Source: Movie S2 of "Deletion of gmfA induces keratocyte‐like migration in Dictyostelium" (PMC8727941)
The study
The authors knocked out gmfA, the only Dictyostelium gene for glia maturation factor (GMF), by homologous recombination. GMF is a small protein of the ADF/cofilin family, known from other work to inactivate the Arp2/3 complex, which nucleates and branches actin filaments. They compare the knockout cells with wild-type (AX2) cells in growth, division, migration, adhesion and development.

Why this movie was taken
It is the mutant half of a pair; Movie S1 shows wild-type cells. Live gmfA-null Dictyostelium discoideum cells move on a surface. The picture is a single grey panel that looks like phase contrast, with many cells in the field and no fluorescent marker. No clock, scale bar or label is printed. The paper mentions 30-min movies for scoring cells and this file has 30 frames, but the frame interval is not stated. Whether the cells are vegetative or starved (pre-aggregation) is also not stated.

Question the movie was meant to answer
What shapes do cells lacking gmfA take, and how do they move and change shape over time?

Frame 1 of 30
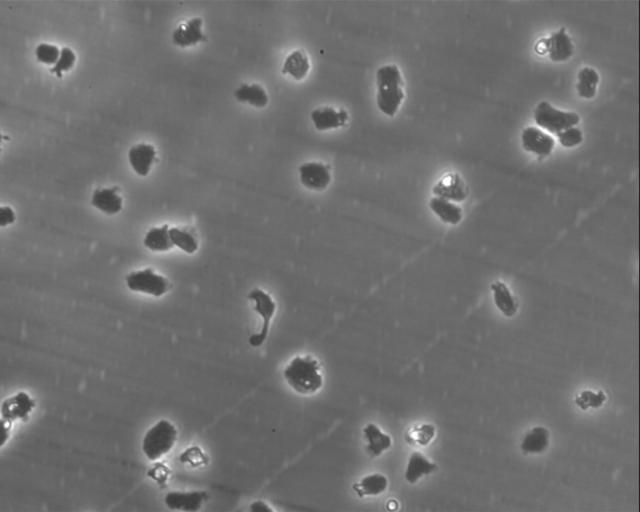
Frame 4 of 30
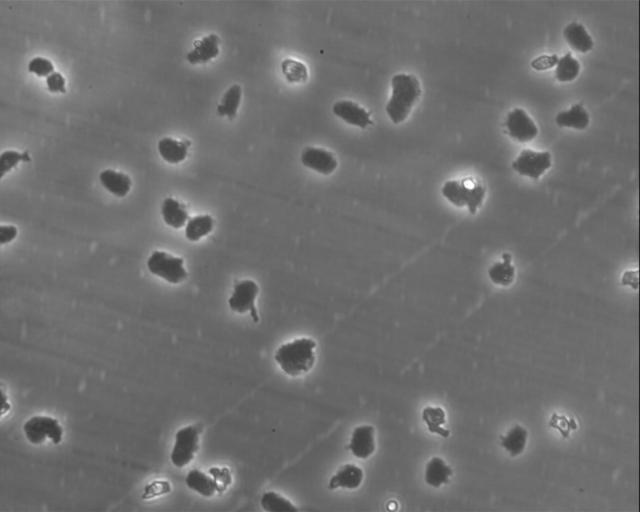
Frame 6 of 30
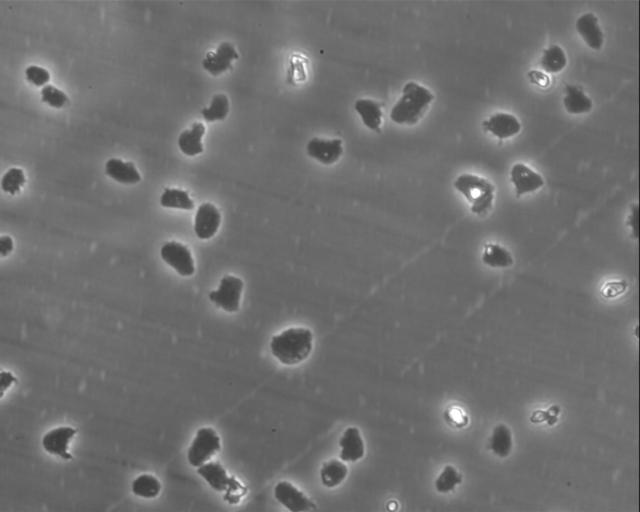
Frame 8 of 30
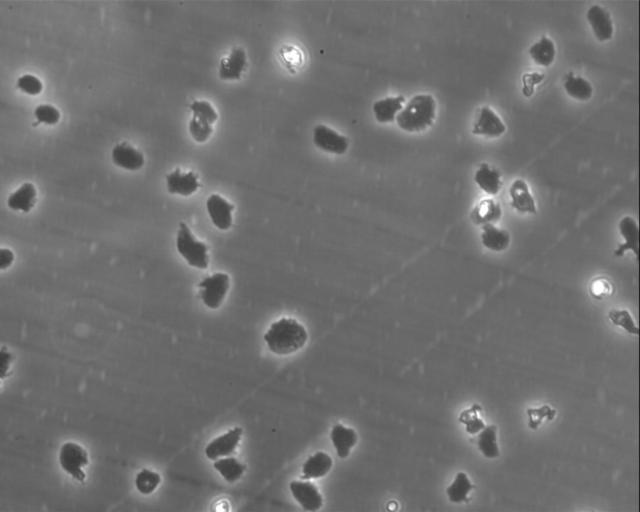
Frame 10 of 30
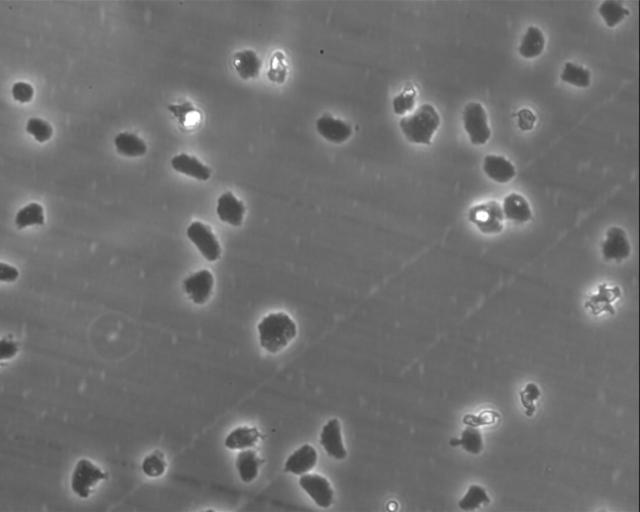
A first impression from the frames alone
The internal bright spot vanishes at nearly regular intervals, like a slow vacuole clock. Seen: the spot enlarges or sharpens, then is lost or strongly dimmed between frames 3-4, 9-10, 14-15, 19-20 and 25-26, so the gaps are 5 to 6 frames. The notes mention only the last loss. Known: the Dictyostelium contractile vacuole fills and discharges cyclically, often within about a minute or less in dilute medium. Inference: repeated filling and discharge fits better than random focus drift, because the spot regrows each time. If frames are about 1 min apart (30 frames, 30-min movies), the cycle would be unusually slow. Either the frames are closer together, sparse sampling is aliasing a faster cycle, or water expulsion is slow in this large mutant cell.

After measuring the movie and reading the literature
One cell's vacuole fills and empties five times
In one large amoeba lacking gmfA, a bright spot behind the cell's centre grows over a few frames and vanishes within one frame five times, most likely an ordinary water-expelling vacuole; nothing here shows that it is slowed.

Dictyostelium amoebae pump out water with a contractile vacuole, a bladder that swells and then empties through the cell membrane. The first reader suspected that a bright spot in one large gmfA-null cell was such a bladder, emptying at long, regular intervals.

What cannot be tested comes first. The movie has no vacuole marker and no stated frame interval, and wild-type cells in Movie S1 are too rounded and bright to compare. So neither the organelle's identity nor any effect of gmfA can be proven here.

The observation holds for this one cell. The spot's brightness and area rise over about three to five frames and collapse within one, in 5 of 5 reported cycles: frames 3-4, 9-10, 14-15, 19-20 and 25-26. A sixth filling starts before neighbours crowd the cell. The spot lies behind the cell centre in 19 of 19 measured frames. Focus is not the cause: substrate marks stay equally sharp and a bright spot in another cell is present in 17 of 17 frames, across three of the losses.

Slow growth, sudden loss and a rear position are what a filling and discharging contractile vacuole gives, and such vacuoles are known at the rear of migrating cells. The source paper's Fig 2F shows bright vesicles in one mutant cell becoming a single round one, matched by holes in the fluorescence. The identity is still an inference.

The 'slow clock' is not supported. A scale bar transferred by eye, measured steps and published speeds put a frame near 24 s if the cells are pre-aggregation, or 47 s if vegetative. The cycle is then about 2 or 4 minutes. Published wild-type vacuoles in water stay visible for 101-118 s on average and reach 5.7 um2; here it is roughly 1.6 or 3.1 minutes and 6 um2. The first figure is ordinary, the second somewhat slow, and buffers differ. The target cell moves more slowly and less straight than most, which weakens the time estimate for it.

Regularity is suggestive only: five events, chosen because they looked regular, with chance 1-5% in simple random models. Counts argue against a population trait: a clear sawtooth appears in 1 of 24 traced mutant cells, and a second cell's fainter spot returns about every two to three frames. My tracer misses some spots, so 1 of 24 is not a rate.

The paper does not discuss vacuoles. Timed vacuole cycles are already published (PMC7262877). What remains new is one example in a gmfA-null cell. Imaging a vacuole marker at 1-2 s, in both strains in the same buffer, would decide whether gmfA matters.

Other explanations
(1) Discharge slowed by loss of gmfA: about 5%; a slow rate for another reason (large cell, less dilute buffer) is more likely. Frames near 60 s are not excluded: they imply 3.2 um/min, within the vegetative SD. (2) Focus drift: about 1%; steady texture, control spot present 17 of 17 frames. (3) Aliasing of a faster cycle: about 5%; smooth growth over 3-5 frames five times argues against; needs faster imaging. (4) Macropinosome or postlysosome released repeatedly: about 8%; same rear place and similar final size argue against; needs a marker. (5) One vesicle moving out of focus inside the cell: about 3%; should not give repeated slow growth and sudden loss. (6) A true clock: weak; filling at a steady rate to a set size gives the same regularity, and the fainter second cell has a different interval.

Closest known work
Nearest: PMC7262877 (opened, passages): Dictyostelium contractile vacuoles timed by DIC (101-118 s mean, wild type) and dajumin-GFP (33.5 s), 2-3 times longer in cpnA knockouts. Same: filling and expulsion, similar size and time. Differs: water, copine mutant, 2 s imaging. PMC9344532 (opened, passages): review of the cycle and rear position; no gmfA. PMC8727941 (source, opened): gmfA knockout, no vacuole analysis. Left as new: only that one gmfA-null cell shows five nearly equal cycles. PMC5012570 and PMC1513554 seen only as search results.

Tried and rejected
Automatic detection failed on visible spots in checks (masks excluded the spot). A check's cell count and its control-spot tracking also failed: it missed the control spot's cell and drifted to the halo after frame 19; redone for the control in a check, confirmed by picture. A check's cell trace still misses target frame 8 and the control cell, so '1 of 24' is a count of clear cases, not a rate. The 74-103 control values in a check used a wide window and are replaced. Wild-type comparison abandoned. Searches for GMF or Arp2/3 in contractile vacuole discharge, and for regular intervals, gave no direct match.

